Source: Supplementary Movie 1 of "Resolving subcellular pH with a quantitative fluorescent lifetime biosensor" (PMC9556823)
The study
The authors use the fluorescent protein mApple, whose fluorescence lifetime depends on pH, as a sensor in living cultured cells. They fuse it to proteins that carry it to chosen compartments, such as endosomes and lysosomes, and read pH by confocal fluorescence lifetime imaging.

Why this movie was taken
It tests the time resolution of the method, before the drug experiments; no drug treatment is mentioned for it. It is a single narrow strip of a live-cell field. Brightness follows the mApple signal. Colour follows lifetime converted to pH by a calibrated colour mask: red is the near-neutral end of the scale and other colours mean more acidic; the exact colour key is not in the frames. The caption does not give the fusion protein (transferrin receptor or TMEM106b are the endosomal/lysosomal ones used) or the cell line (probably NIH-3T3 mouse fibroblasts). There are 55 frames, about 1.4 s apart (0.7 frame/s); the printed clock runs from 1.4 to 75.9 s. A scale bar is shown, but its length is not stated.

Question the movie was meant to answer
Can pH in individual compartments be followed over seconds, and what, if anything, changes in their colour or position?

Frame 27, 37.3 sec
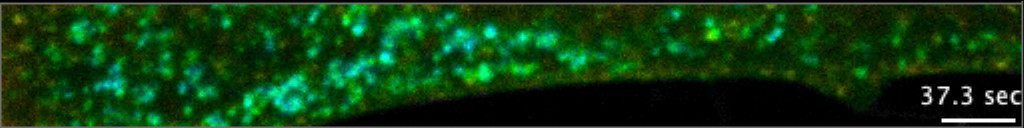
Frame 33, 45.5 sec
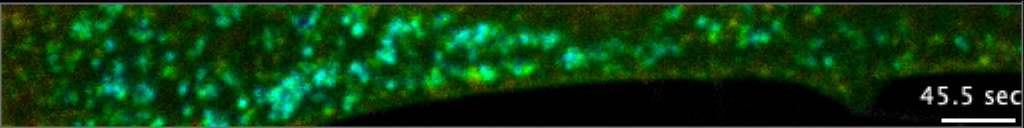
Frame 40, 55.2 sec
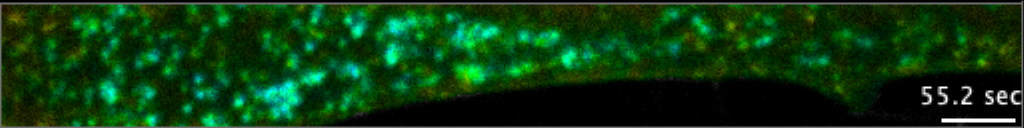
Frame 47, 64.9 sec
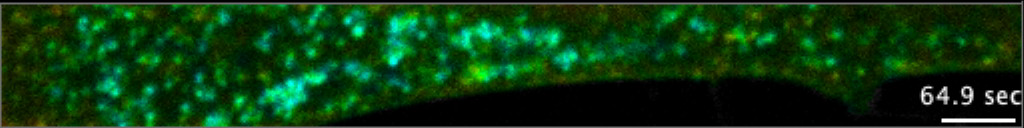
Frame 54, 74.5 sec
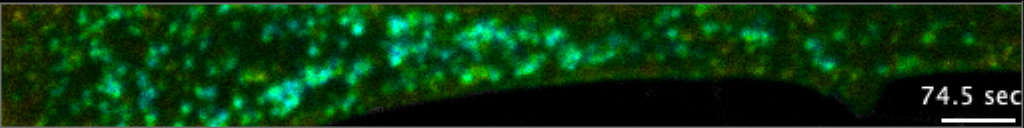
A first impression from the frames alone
One border compartment brightens and reads nearer neutral while the rest of the cell drifts toward acidic. Seen: early on, this stretch of border holds an ordinary acidic row. From about 33 to 41 s one body there brightens and its mApple reading moves toward neutral. It then stays among the least acidic bright bodies nearby to 75.9 s, although its position and neighbours shift. This runs against the shared drift, so that drift alone cannot explain it. Inference: a compartment may have lost protons in place (V-ATPase detachment, membrane leak, a transient pore to the outside), or a less acidic endosome may have arrived and stayed. Brightening together with a neutral shift would suit de-acidification of a red fluorescent protein that is dimmer in acid, but a newly arrived vesicle would look the same. The earlier notes record the two-toned group from about 36 s but not that its onset opposes the drift.

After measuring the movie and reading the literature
A mildly acidic vesicle joins an acidic one
In one place in one cell, a spot that seemed to lose its acidity is best read as a separate, already mildly acidic vesicle that moved or came into focus beside a strongly acidic one and grew brighter with little change in its own colour.

This is one event in one cell. Raw photon lifetimes, focus stacks and vesicle markers are not available, so the cause cannot be tested. pH below is display hue read with the paper's colour bar, so differences matter more than values.

The first reader saw a border compartment brighten and turn less acidic while the cell drifted the other way. A local change is there. Near x 470, y 76, apparent pH rises by 0.26 between frames 13-20 and 28-39 with x1.38 brightness. Only 3 of 648 overlapping windows rise as much, and 2 to 9 of about 600 for other epochs. The site was picked after looking, and a few pixels away the rise is absent.

It does not look like one body changing. Two lie side by side. In 19 of 19 frames with a less acidic peak in the box, a separate acidic peak was there too. The acidic one slides about 13 pixels toward the site between frames 22 and 26 and remains near pH 5.5-5.6 in most frames. The other reads about 6.2 when first a clear peak at frame 22. From frames 22-24 to 30-37 it brightens from 153 to 210 while its apparent pH goes from 6.16 to 6.24 (p=0.22). By the paper's intensity curve, that brightening by proton loss would need roughly +0.3, if display intensity is linear.

Some results go against this reading. The pH slope over frames 22-46 is slightly positive (p=0.025; drift-corrected 0.018), though weaker without the last point (p=0.16; 0.11). No qualifying less acidic peak was found in frames 16-21 or 25-27, so its arrival was not seen directly, and one acidic body at (463,76) is not followed after frame 22.

The contrast with the drift is weaker than claimed: the field falls from 5.95 to 5.66 by frame 15 and is nearly flat at the onset. The early row already held greener bodies. Other bright bodies above 6.1 lie mostly at the right-hand border.

The simplest account, at about 75%, is a mildly acidic endosome that moved or came into focus beside an acidic one, with some colour from the near-neutral border. The paper shows such neighbours in transferrin-receptor cells; that this movie uses that protein is inferred. The other two movies, over 60 minutes, cannot test it. All five main figures were viewed and none plots this event. Less acidic peripheral organelles and endosome-lysosome kissing are already described. The finding is probably ordinary traffic.

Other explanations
1. In-place proton loss, by any cause, about 10%. For: real local neutral shift with brightening; mApple is dimmer in acid (Fig 1c); slope marginally positive; abrupt appearance of the less acidic peak at frame 22. Against: it reads 6.25 at its first qualifying peak; by my reading of Fig 1c a x1.37 gain at pH 6.2 needs about +0.3, and +0.07 is seen, though display intensity may not be linear. One acidic body, (463,76) in frames 16-22, is not individually followed afterwards, so fast conversion is not excluded. V-ATPase detachment, leak and pore are all untested.
2. Mixing of an ordinary body with the near-neutral border signal, about 12% as main cause, likely a contributor. For: the highest readings (6.5 at frame 46, y 79) are toward the border; most red-track readings at y>=80 are 6.3-6.5. Against: the body reaches value 230, well above the border.
3. Drift, bleaching or display scaling, about 2%. Against: the field moves the other way and is nearly flat by onset; no duplicated frames. Green clips in 50% of the acidic partner at frame 26, but in none of the sampled neutral-body pixels at frames 21, 26, 31 and 36.
4. Noise, about 1%: top few windows of the field scan in all four epoch pairs.

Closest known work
Nearest, opened: PMC9556823 (source). Same sensor; pH differences between neighbouring vesicles and near-neutral surface TfR shown. It describes no seconds-scale single event in what I read. What is left as new: only the record of one such pairing over about a minute, with no new mechanism.
PMC11151095 (opened): less acidic organelles enriched at the cell periphery, V1 exchange, and kissing and fusion of endosomes with lysosomes in live NRK cells; differs in marker, and its event movie lasts 16 min.
PMC5603529 (opened): pH of individual endosomes by STED; packed endosomes merge at confocal resolution, the ambiguity here.
PMC10511057 (not opened, abstract): peripheral recycling endosomes approach, contact and separate from early endosomes; similar motion, no pH in the abstract.

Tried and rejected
A least-acidic-pixel track was dropped as evidence of constant pH because it selects on colour; brightness peaks and fixed windows were used instead. The brightness-peak path is hand-picked (17 frames) and skips frames where the neutral part was only a shoulder. The coexistence count excludes those frames too. A 16x30 px window weakens the result (at best +0.09 at the checked points, 3.8% of windows equal or exceed it) because it averages both bodies. At (477,72), a few pixels from the best point, the small window shows no rise (-0.04), and at the acidic partner (486,73) it falls (-0.19). First kymograph failed, rerun in a check. Red-peak tracking sometimes jumped to the border.

